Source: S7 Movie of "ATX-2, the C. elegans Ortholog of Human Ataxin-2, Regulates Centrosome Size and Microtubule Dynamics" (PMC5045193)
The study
The authors examine what ATX-2, the C. elegans counterpart of the human RNA-binding protein Ataxin-2, does in early embryonic cell division, looking at centrosomes, microtubules and cytokinesis.

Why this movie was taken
It is part of the analysis of microtubule behaviour at first metaphase. Embryos express EBP-2-GFP, which marks the plus ends of growing microtubules; signal at the centrosomes was also measured. Left panel: wild type. Right panel: atx-2(ne4297), a temperature-sensitive mutant whose ATX-2 lacks the C-terminal 128 amino acids. The display is greyscale and appears inverted (darker = more GFP). Spinning-disk confocal, single plane through the centre of the centrosomes; 21 frames, 500 ms apart, 10 s in total (printed clock 00:00:000 to +00:10:000), played at 6 fps. Scale bar 5 µm. Not stated for this movie: the temperature, which end of the embryo is anterior, and whether both panels have the same contrast settings.

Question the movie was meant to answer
How do EBP-2-GFP signal and the growth of microtubules at first metaphase compare between wild-type and atx-2(ne4297) embryos?

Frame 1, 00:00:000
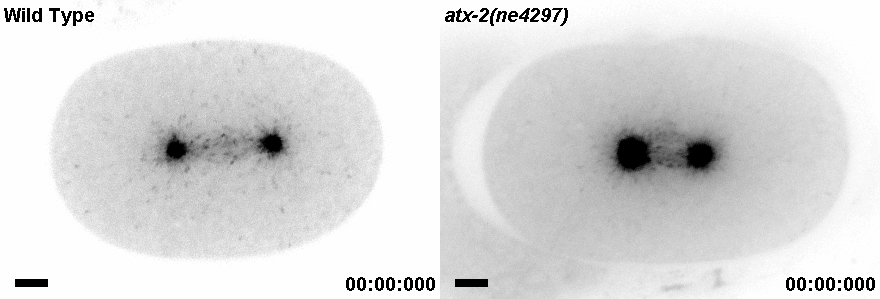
Each one-cell embryo has built its first mitotic spindle, with two centrosomes facing each other across the chromosomes, which are unlabelled here. In C. elegans, the pericentriolar material around the centrioles matures before mitosis and nucleates microtubules through γ-tubulin. Some grow inward to the chromosomes, while astral ones grow toward the cortex, where dynein-based pulling positions the spindle. EBP-2, an EB1-family protein, binds the growing plus end and leaves as growth stops, so each comet is one polymerising microtubule. Dense signal at a centrosome mostly reflects many new ends leaving together. The experiment asks whether losing the ATX-2 C-terminus alters how many microtubules start growing, or how they grow.

The wild-type spindle spans about 14-15 µm between compact centrosomes, and separate comets are scattered through the cytoplasm as far as the cortex. The mutant spindle is shorter, about 10 µm, and its EBP-2-rich centrosomes are broader, one more than the other, with a dense halo; few distinct comets show farther out. This could mean excess nucleation or enlarged centrosomes, with fewer microtubules reaching the periphery. However, the centres are saturated, and the mutant's haze and possibly different contrast could exaggerate their size and hide distant comets. A single frame cannot give growth speed.

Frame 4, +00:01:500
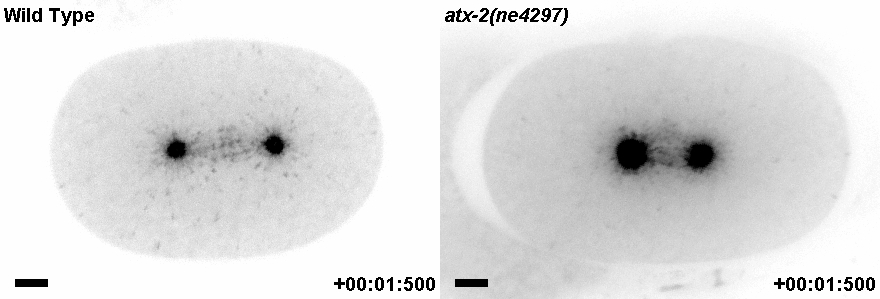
Microtubules are growing throughout this interval while the spindle itself holds nearly still, as expected of a metaphase spindle whose polymer turns over continuously. In the wild type, EBP-2 comets near the asters change position from frame to frame. Those that can be matched move away from the spindle by roughly 0.3-0.5 µm in half a second, close to the 0.73 µm/s reported for astral growth at this stage (PMC5437269, PMC5071606). Comets also gather around the middle of the wild-type spindle, where plus ends probably grow close to the chromosomes, though plane changes could contribute.

In the mutant, the short spindle and broad EBP-2-rich centrosomes persist, so they are not momentary fluctuations. Small projections at the edge of the larger aster change, suggesting that its microtubules are still dynamic. Farther out, about 11 µm from the larger centrosome, one faint comet advances outward by about 0.9 µm over 1.5 s, roughly 0.6 µm/s. At least one mutant microtubule is therefore growing deep in the cytoplasm, although comets like it are fewer and fainter than in the wild type.

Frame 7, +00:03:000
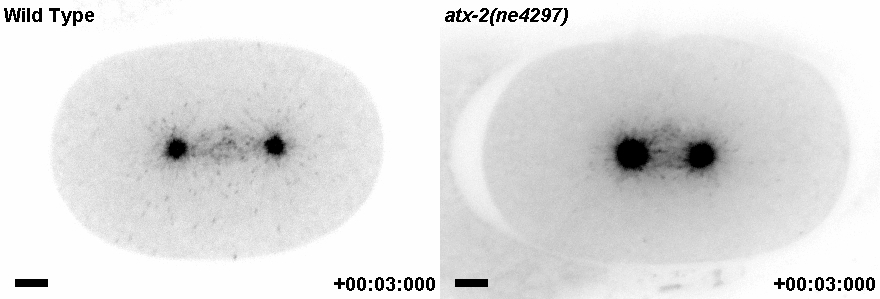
Astral microtubules in the wild type are growing all the way to the cell boundary. One EBP-2 comet on the flank of the spindle can be matched through successive frames as it advances about 1.3 µm in 1.5 s, roughly 0.9 µm/s, and arrives at the cortex by the end. This firmer track supports the earlier growth estimate, toward its faster side. Cortical contact is what would let dynein pull on the microtubule, although neither capture nor pulling is visible here. Comets also keep replacing one another around the middle of the spindle, strengthening the view that plus ends continually grow near the chromosomes.

Both spindles keep their lengths, about 15 µm and 10-11 µm, so neither shows anaphase elongation. In the mutant, fine radial projections around both broad centrosomes change, and two comets on opposite flanks of the spindle move outward at roughly 0.6-0.7 µm/s. The sparse periphery is therefore not a complete block of growth, and the microtubules that do extend grow at much the usual pace. Fewer escaping microtubules, earlier catastrophe, or masking by haze all remain possible.

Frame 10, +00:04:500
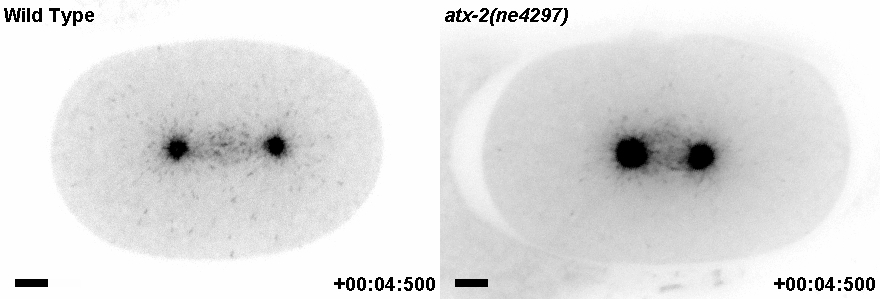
Microtubule growth is at steady state in both embryos, with plus ends turning over inside spindles that hold their lengths. In the wild type, different microtubules reach the same stretch of flank cortex one after another. While one EBP-2 spot sits at the boundary, a second comet is already about 1.4 µm behind it; this one advances about 1.1 µm in a second and is at the cortex by the end, with a third about 3 µm farther in. Successive arrivals, rather than one lingering plus end, therefore explain the spots recurring there. Comets near the chromosomes rearrange at every step, as expected of continual plus-end growth rather than a fixed structure.

In the mutant, the centrosomes remain broad and unequal, while EBP-2 between them forms changing, fibrous streaks, so inward growth also continues. Several comets well outside the asters can be followed outward at roughly 0.5-0.8 µm/s, overlapping the wild-type range. Distant growth is thus slowed little, if at all, and the clear differences so far are centrosomal signal, spindle length and the number of far-reaching comets.

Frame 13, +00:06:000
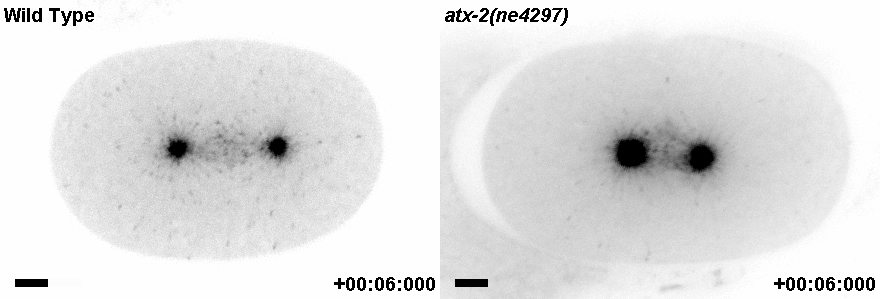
Astral microtubules in the wild type are reaching the cortex and then losing their growing ends. The EBP-2 spot at the cell boundary fades over about a second, while a comet behind it advances toward the same stretch at roughly 0.6-0.7 µm/s. A neighbouring comet covers about 1.5 µm in 1.5 s, ending just inside the cortex. EBP-2 probably leaves because polymerisation stops there; in other embryos at this stage it stays at the cortex for about 1.7 s (PMC5552355). An end slipping out of the plane would look the same. The difference in speed falls within normal variation and tracking error.

Mutant microtubules also grow out to the cell edge. On one flank two EBP-2 comets travel close together, and the leading one is within about 0.7 µm of the boundary by the end; another comet on the same flank and one on the opposite flank keep advancing outward, and longer matching of such comets gives about 0.6-0.8 µm/s. Loss of the ATX-2 C-terminus therefore does not stop microtubules from crossing the cytoplasm, though few do so at any moment. The spindle stays about 10.5 µm long, against 15 µm in wild type, between broad centrosomes whose projections keep changing.

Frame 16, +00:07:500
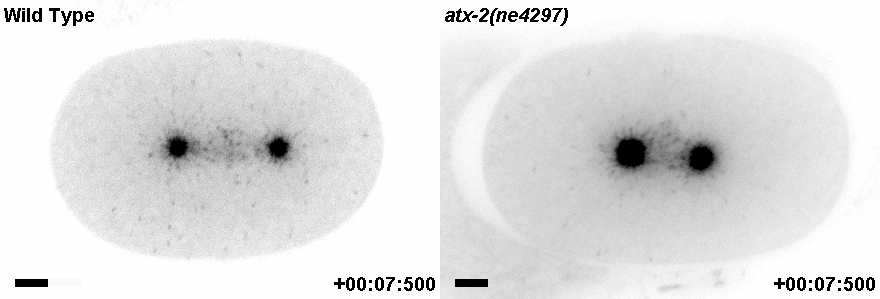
Mutant astral microtubules reach the cortex in this interval. Of the two EBP-2 comets travelling together on one flank, the leading one is at the cell boundary at the start and the second nears the same stretch by the end, while a third, some 8 µm along that flank, advances about 0.8 µm in a second. Contact with the cortex, and so the chance of being pulled, is not lost in the mutant; it is rarer. In the wild type, a flank comet seen earlier just inside the boundary reaches it and its EBP-2 is gone by the end, as comets elsewhere keep replacing one another around the asters, near the chromosomes and outward.

Short comet-like projections surround the larger mutant centrosome and stand out more clearly by the end, so some plus ends emerge from the dense signal and begin growing outward.

Both spindles change length by no more than about 0.1 µm, at about 15 and 10.5 µm. The mutant combines broad EBP-2 signal with a short spindle, so it probably has altered nucleation or force balance rather than simple centrosome enlargement. Weaker astral pulling, with fewer microtubules at the cortex, is one possibility, but forces are not measured here.

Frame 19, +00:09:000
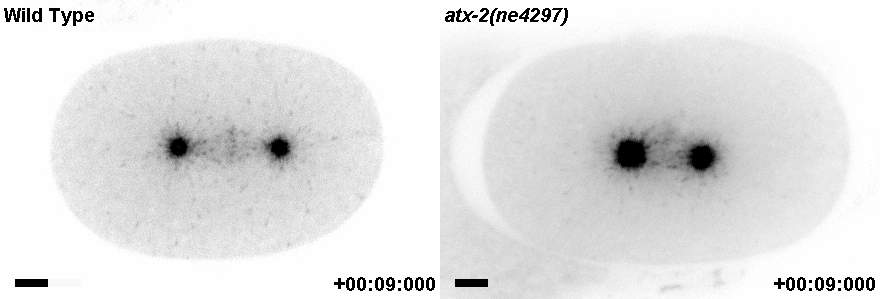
Wild-type microtubules keep growing in both directions from the centrosomes. Between the poles, the EBP-2 spots rearrange every half second, yet they keep concentrating in a band across the middle of the spindle. That is what a stable metaphase plate would produce if inward-growing plus ends continually replaced one another near the unlabelled chromosomes. On the outer side of one aster, separate comets follow much the same path toward the nearest polar cortex: one is nearing it, and another runs about 6 µm behind at about 0.8 µm/s. Successive microtubules therefore use similar routes there, perhaps as a loose bundle; a faint line along the path could be part of one.

In the mutant, short projections around the broad centrosomes and streaks between them also change, so growth persists close to the poles. Fewer plus ends travel farther out, but they complete the journey. The EBP-2 spot at the flank boundary disappears within half a second, much as in the wild type, and another comet, after a steady run at about 0.7 µm/s, arrives at the cortex some 8 µm along that flank. Both spindles hold their lengths, at about 15 and 10.6 µm, with no sign of anaphase.

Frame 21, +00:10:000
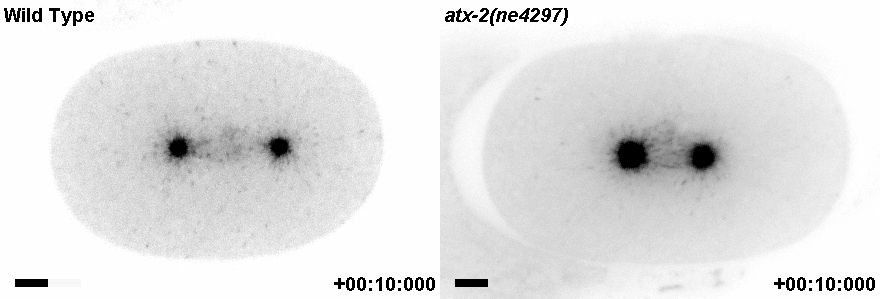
Wild-type astral microtubules are still reaching the cortex as the movie ends. On one flank, two EBP-2 comets about 5-6 µm apart each advance another half micrometre in the last step and come to within about 0.7 µm of the cell boundary, both still bright, so their ends are polymerising right up to contact. Contact is therefore not confined to the stretch seen earlier.

In the mutant, two close EBP-2 comets about 16 µm from the larger centrosome creep outward side by side, as they have over the last two seconds at roughly 0.4-0.6 µm/s, and become more distinct. On the other side, a faint speck shifts outward by about 0.5 µm between the last two frames. Some mutant microtubules do grow far out, which argues against growth failing early everywhere.

Over 10 s, the mutant keeps its shorter spindle, broader EBP-2-rich centrosomes and fewer distant comets. Comets followed for at least 3.5 s move at a median of about 0.7 µm/s in wild type and 0.6 µm/s in the mutant, so growth there is at most modestly slower in this one pair. Greater nucleation would fit the centrosomal signal, but contrast and haze leave it unproven.

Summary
Microtubules in both first-metaphase spindles keep growing and being replaced while the spindles nearly hold their form. Centrosomes nucleate them, and EBP-2 rides each plus end until growth stops. In wild type, astral microtubules grow outward at roughly 0.6-0.9 µm/s and reach the cortex all round the cell. One arrives on the flank by +00:03:000, a second at the same stretch by +00:04:500 and fades by +00:06:000, and two more end near the opposite flank's cortex at +00:10:000. Inward-growing ends keep replacing one another near the unlabelled chromosomes.

In the mutant, changing streaks and projections show growth close to its broad, unequal, EBP-2-rich centrosomes. Fewer comets travel far, but some reach the cortex on one flank, at about +00:06:500, +00:08:000 and +00:09:000. Both spindles lengthen slightly over 10 s, from 14.6 to 15.3 µm in wild type and from 10.2 to 10.7 µm in the mutant, too little to indicate anaphase. Cortical pulling is known from other work but was not measured here.

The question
The movie answers partly. Every frame shows more extensive centrosomal EBP-2 signal in the mutant: the darkest areas are about 3.5-5 µm across, against 2.6 µm in wild type. They shrink as the whole mutant panel fades, so this is not evidence of centrosomes getting smaller. Within 3-7 µm of a pole, about eight distinct comets per frame can be detected outside the spindle in each embryo; beyond 7 µm there are about 20 in wild type and 11 in the mutant. Roughly 20 wild-type tracks end within 1.5 µm of the cortex, against about three convincing ones in the mutant. More nucleation, or larger centrosomes holding more plus ends, would explain the first difference; fewer microtubules growing far, or haze hiding faint ones, the second. Growth speed can be compared: comets followed for 3.5 s or longer have a median of 0.70 µm/s in wild type (47 tracks) and 0.57 µm/s in the mutant (32), or 0.70 and 0.64 µm/s beyond 7 µm. Growth is therefore similar or modestly slower in the mutant. Mild loss of the polymerase ZYG-9 slows growth by a similar amount, 0.73 to 0.65 µm/s, and cuts cortical arrivals by 31% (PMC5071606), so a small change could matter. Saturation and unknown contrast prevent comparison of intensity, and one embryo per genotype is shown.

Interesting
1. The mutant has the shorter spindle despite a longer embryo, about 56 against 51 µm. In a separate pair of embryos from the same study, marked by ZYG-1, the centrosomes are also closer in the mutant at first metaphase, about 9.7 against 12.1 µm. Spindle length normally tends to increase with cell size, so outward force or spindle assembly may be altered. The lengths are clear here; the cause is uncertain. Measure length against cell size in many staged embryos, then cut spindles by laser and record pole recoil.

2. The mutant's two centrosomes differ in EBP-2 extent throughout. They may have matured unequally, or one may lie nearer the focal plane. The difference is persistent, but its meaning is uncertain. Image γ-tubulin and SPD-5 in z-stacks from centrosome separation onward.

3. The wild-type spindle lies off centre and moves slightly farther, its midpoint going from about 1.3 to 1.9 µm off; the mutant spindle stays central. Wild type may have begun posterior displacement, while the mutant may be pulled less, as its scarce cortical arrivals would allow, or be at an earlier stage. I am moderately sure of the positions, not the cause. Follow polarity and chromosome markers through anaphase, with and without GPR-1/2 depletion.

